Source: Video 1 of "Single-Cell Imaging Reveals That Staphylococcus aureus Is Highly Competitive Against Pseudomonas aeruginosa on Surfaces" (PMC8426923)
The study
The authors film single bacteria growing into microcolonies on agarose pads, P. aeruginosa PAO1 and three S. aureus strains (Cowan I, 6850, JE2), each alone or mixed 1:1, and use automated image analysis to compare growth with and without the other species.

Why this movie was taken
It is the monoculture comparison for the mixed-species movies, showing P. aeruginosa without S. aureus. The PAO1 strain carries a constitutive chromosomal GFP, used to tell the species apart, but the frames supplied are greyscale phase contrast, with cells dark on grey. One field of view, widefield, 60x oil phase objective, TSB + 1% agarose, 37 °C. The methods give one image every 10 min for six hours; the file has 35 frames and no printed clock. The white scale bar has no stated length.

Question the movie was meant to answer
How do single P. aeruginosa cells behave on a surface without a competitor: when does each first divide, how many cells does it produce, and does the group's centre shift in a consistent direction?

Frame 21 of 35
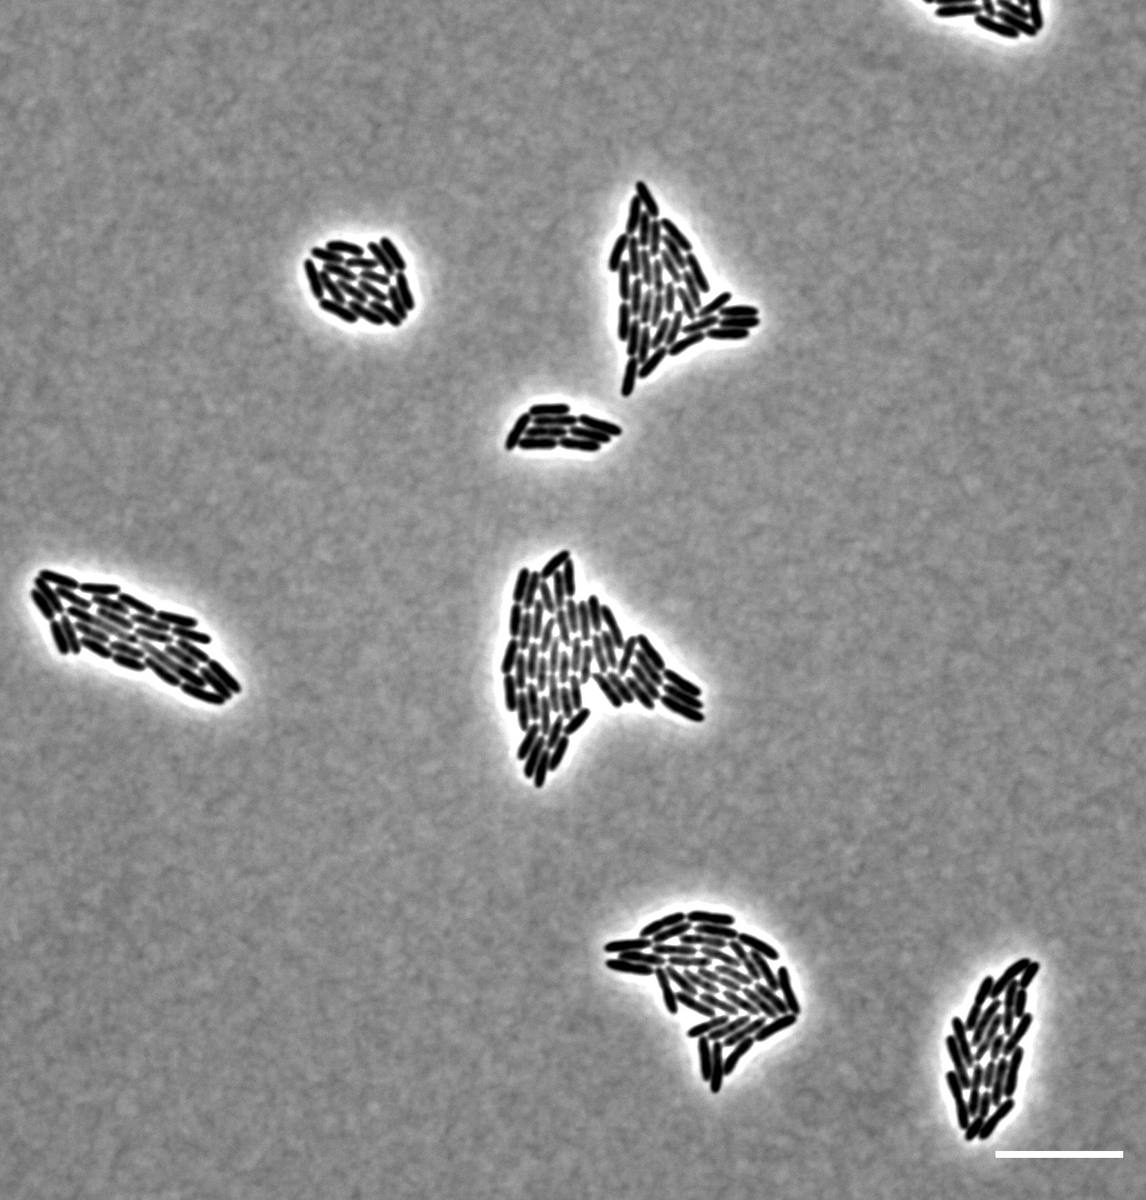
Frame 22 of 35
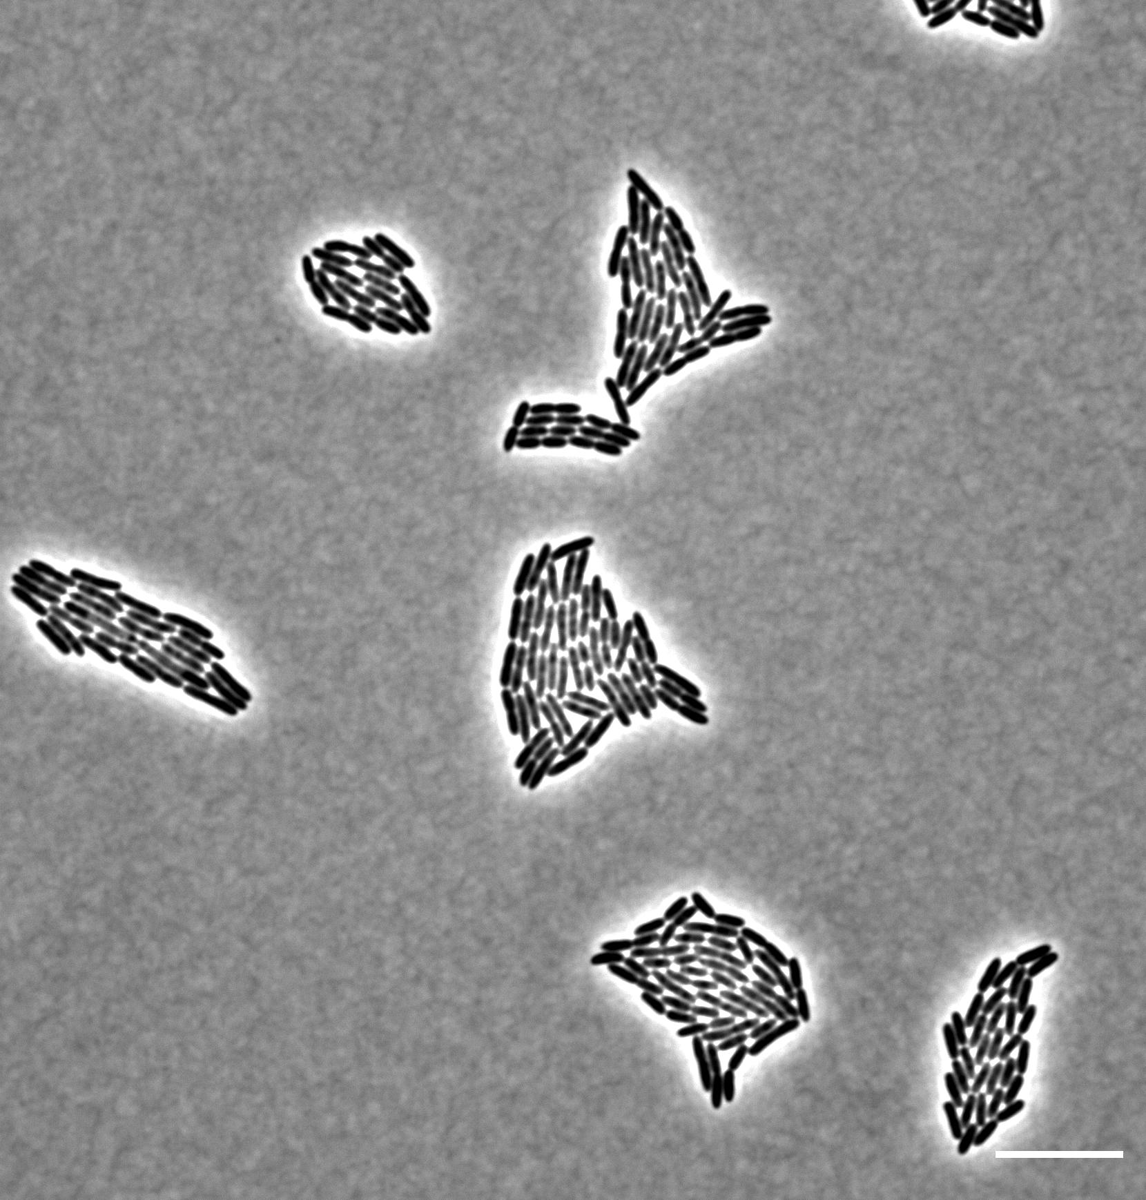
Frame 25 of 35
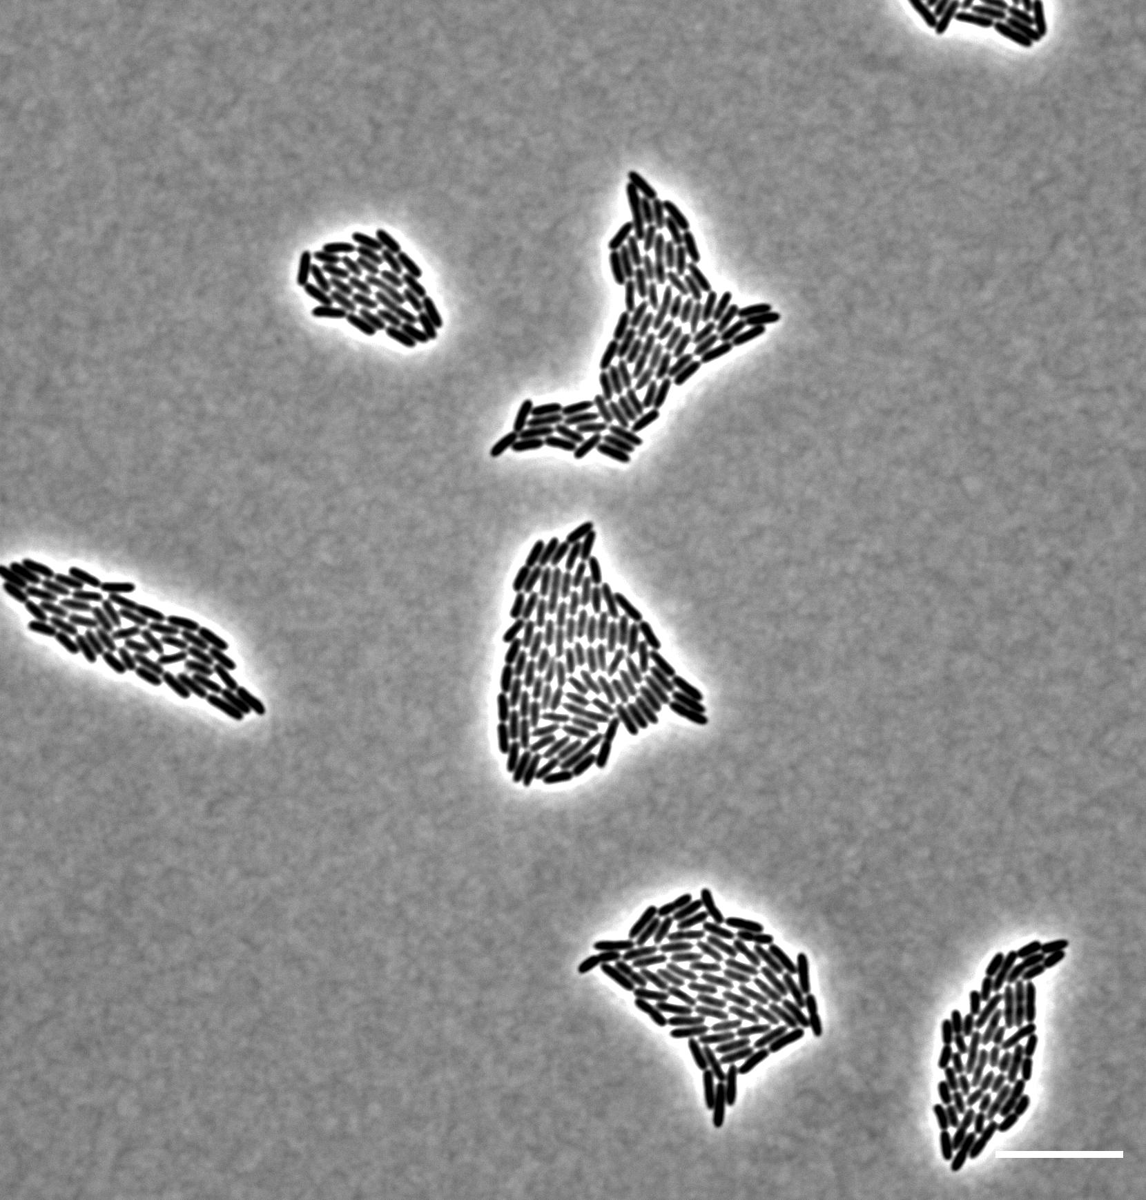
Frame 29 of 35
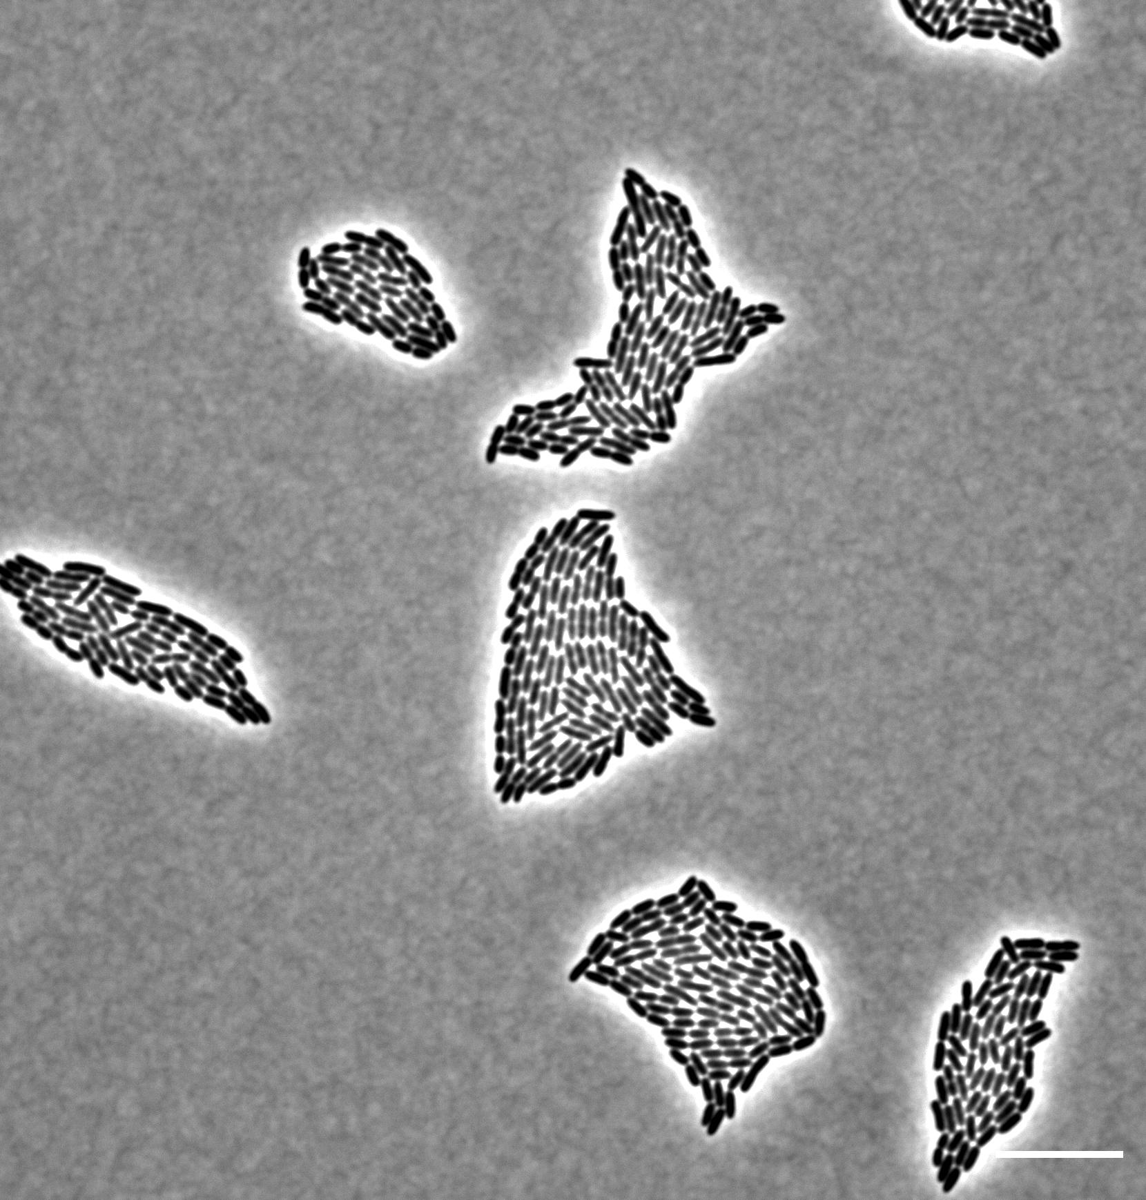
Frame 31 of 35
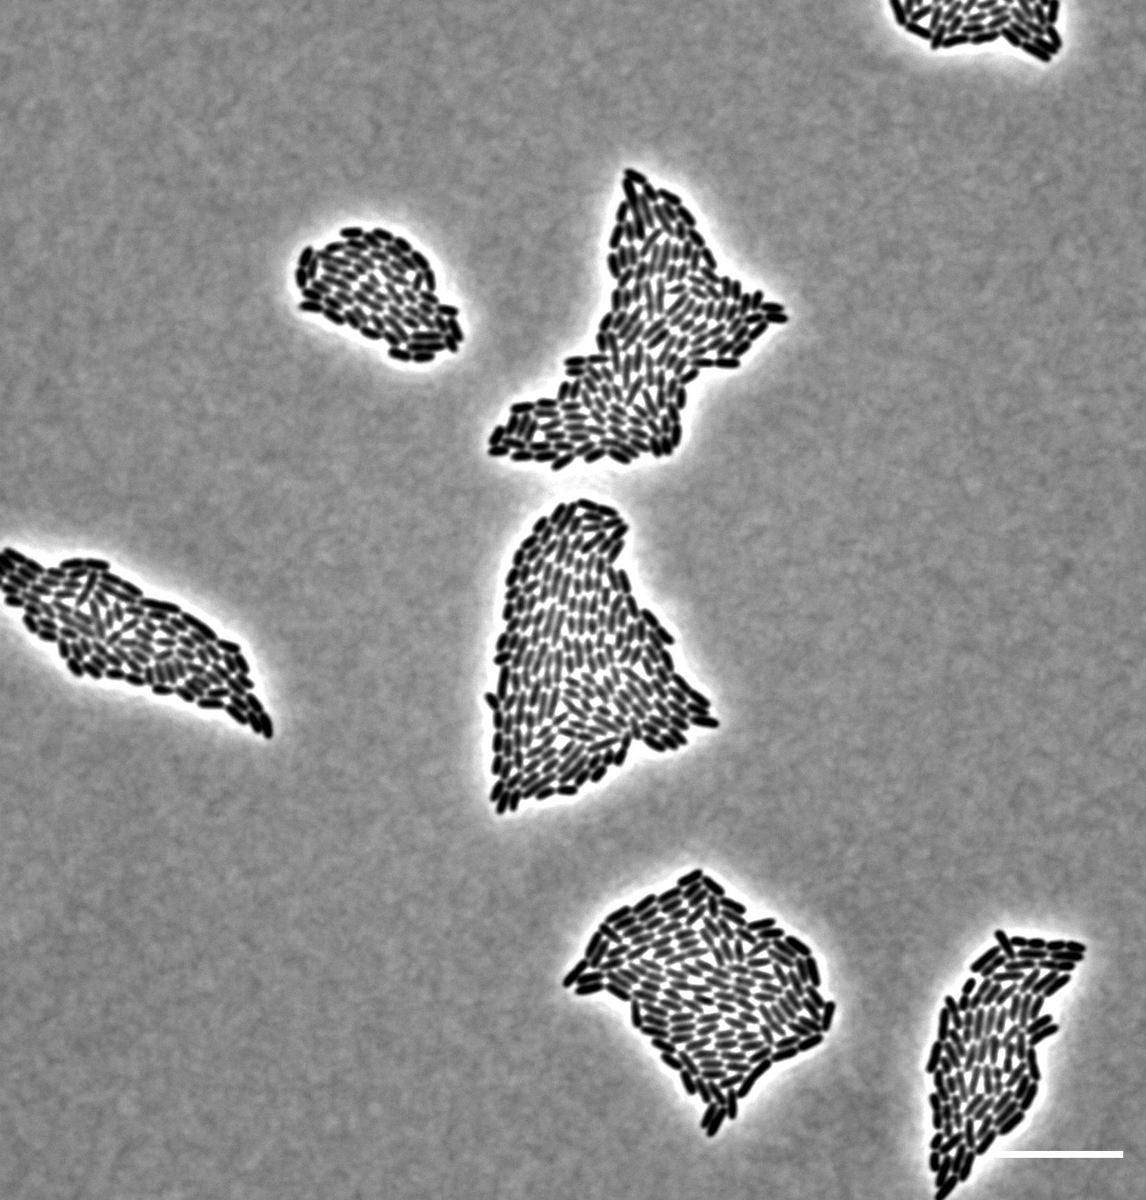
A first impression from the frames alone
Abrupt field-wide near-stop of growth, then partial recovery. Seen: outlines expand strongly up to about frame 23, barely change in frames 24-26, then expand again more slowly by frames 28-30. Earlier notes estimate about 25% per frame falling to 2-3%, then back to 6-7%. Clones of different size and age change together, which argues against crowding inside a clone or a clone-age effect. Inference: a shared limit such as oxygen or a preferred TSB nutrient, followed by adaptation (a diauxic-like switch, microaerobic respiration or nitrate use). An abrupt stop with recovery is not what simple monotonic depletion predicts. A temperature, focus-light or stage disturbance shared by the field is also possible.

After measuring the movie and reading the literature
Pseudomonas colonies across the field stall together
After roughly three and a half hours on a covered pad, all the measurable Pseudomonas colonies in a field almost stop growing within a few images, and in three of four movies they then speed up partly again; a shortage of oxygen would explain this but was not measured.

What could not be tested comes first: no oxygen reading, timestamp, temperature log, replicate monoculture or S. aureus monoculture movie is available. The stall is seen; its cause is inferred.

In the P. aeruginosa monoculture, all 6 usable regions (7 of the paper's 8 groups) grow at about 22-24 % per frame, then fall to 0.3-3.3 % within one to three images from frame 22-23, and later reach 5-8 %. Small and large colonies change together, so crowding or clone age is not the cause. By eye, cells in the upper-left clone hardly move in frames 23-26.

The stall repeats in 12 of 12 P. aeruginosa regions in the three mixed movies, from frames 19-21, making 18 of 18 overall. Recovery is less general: 12 of 18 regions, and 0 of 5 in Movie S2.

S. aureus in the same fields also slows, but less in matched windows: P. aeruginosa about 22 to 3 % per frame; Cowan I 24.6 to 11.4, 6850 about 16 to 8, JE2 24.3 to 8.3. That argues against a pure interval error in those movies. The contrast is smaller if each region's own minimum is used, and in S3 it nearly disappears. JE2 speeds up again; 6850 does not.

The best reading is a pad-wide shortage, most likely oxygen (about 60 %). A rough budget with assumed values puts oxygen demand at 5-34 times the stock in the pad, against a tiny use of TSB, and S. aureus can ferment. Against it, air channels were cut, the local biomass at onset differs about twofold between monoculture and mixed fields, and onset times cluster within about 3 frames, so a timed disturbance or light effect survives. A scarce nutrient also survives.

The paper plots cell counts in which several groups flatten, though others keep rising. Figure S1 and Figure 2 average over the stall or show endpoints, Figures 3 and 4 concern direction and contact, and the Discussion does not mention it. PMC8119678 already measured respiratory anoxia made by PAO1 microcolonies in agarose. What remains new is the sharp, field-wide growth crash in a standard covered pad and its unequal effect on the two species in 3 of 3 mixed movies. It is mainly a caution for this assay; an oxygen sensor, added nitrate, lower inoculum and an open pad would settle the cause.

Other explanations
Scarce preferred nutrient or diauxic switch, about 15 %. For: stall and recovery, species difference. Against: small fraction of medium used (inferred), S. aureus slows too. Not tested.
Temperature, stage or other timed disturbance, about 8 %. For: onset within about 3 frames in all four movies; the series are drift-corrected, so stage events are hidden. Against: recurrence in separate strain combinations and unequal species response. Needs logs.
Cumulative light dose, about 5 %. For: similar frame number; PA carries GFP, SA does not. Against: recovery in 3 of 4 movies while imaging goes on; SA slows too. Needs an unilluminated field.
Uneven frame intervals, about 2 %. A pure time-scale error would slow both species by the same factor; matched windows give 6.2-7.6x for PA and 2.0-2.9x for SA. This cannot be tested in S1, which has one species.
Secreted inhibitor, quorum sensing or stationary-phase entry, about 7 %; not tested.
Other, about 3 %.
Rejected: crowding or clone age (small and large colonies together), S. aureus antagonism as the necessary cause (S1 has none), mask artefact (18 of 18 under two closing radii, plus direct viewing).

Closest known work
Nearest, PMC8119678 (opened, passages): PAO1 in 1 % agarose discs with oxygen nanosensors. Respiration makes the agarose anoxic, onset depends on seeding density, microcolony size is inversely related to density, Nar/Nir follow. Same: many small PAO1 microcolonies jointly exhausting oxygen in agarose. Left as new: a frame-resolved, field-wide growth crash within about 1-3 images in a channelled coverslip pad, with partial recovery in 3 of 4 movies and a smaller simultaneous slowing of S. aureus; but here oxygen is not measured.
PMC11445780 (opened, passages): same lab, colony-area curves on similar pads; no stall described in what I read.
PMC10973877 (opened, passages): E. coli growth rate on sealed pads peaks at 1-2 h, then declines.
PMC3073907 (opened, passages): warns of declining oxygen in sealed pads.
PMC6494883 (opened, passages): anoxia reduces P. aeruginosa's dominance over S. aureus in an isolate-dependent way.
PMC4208399, PMC12403760 (not opened; abstracts): nitrate or low-oxygen denitrification.

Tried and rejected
Global filled masks, tight S. aureus masks and one crashed script were discarded; S. aureus needed an 18 px closing, with overlays checked. P. aeruginosa rerun with that same radius still stalls. In S3, the clipped box of a check was replaced by a full one (PA6_bottom). S3 S. aureus masks miss cells stacked out of focus, so the late values are weak. S4 S. aureus regions include engulfed P. aeruginosa, so they describe mostly S. aureus aggregates. P. aeruginosa touching S. aureus was not measured. My first report overstated two things: recovery as general (S2 lacks it) and the drift check (series already drift-corrected).

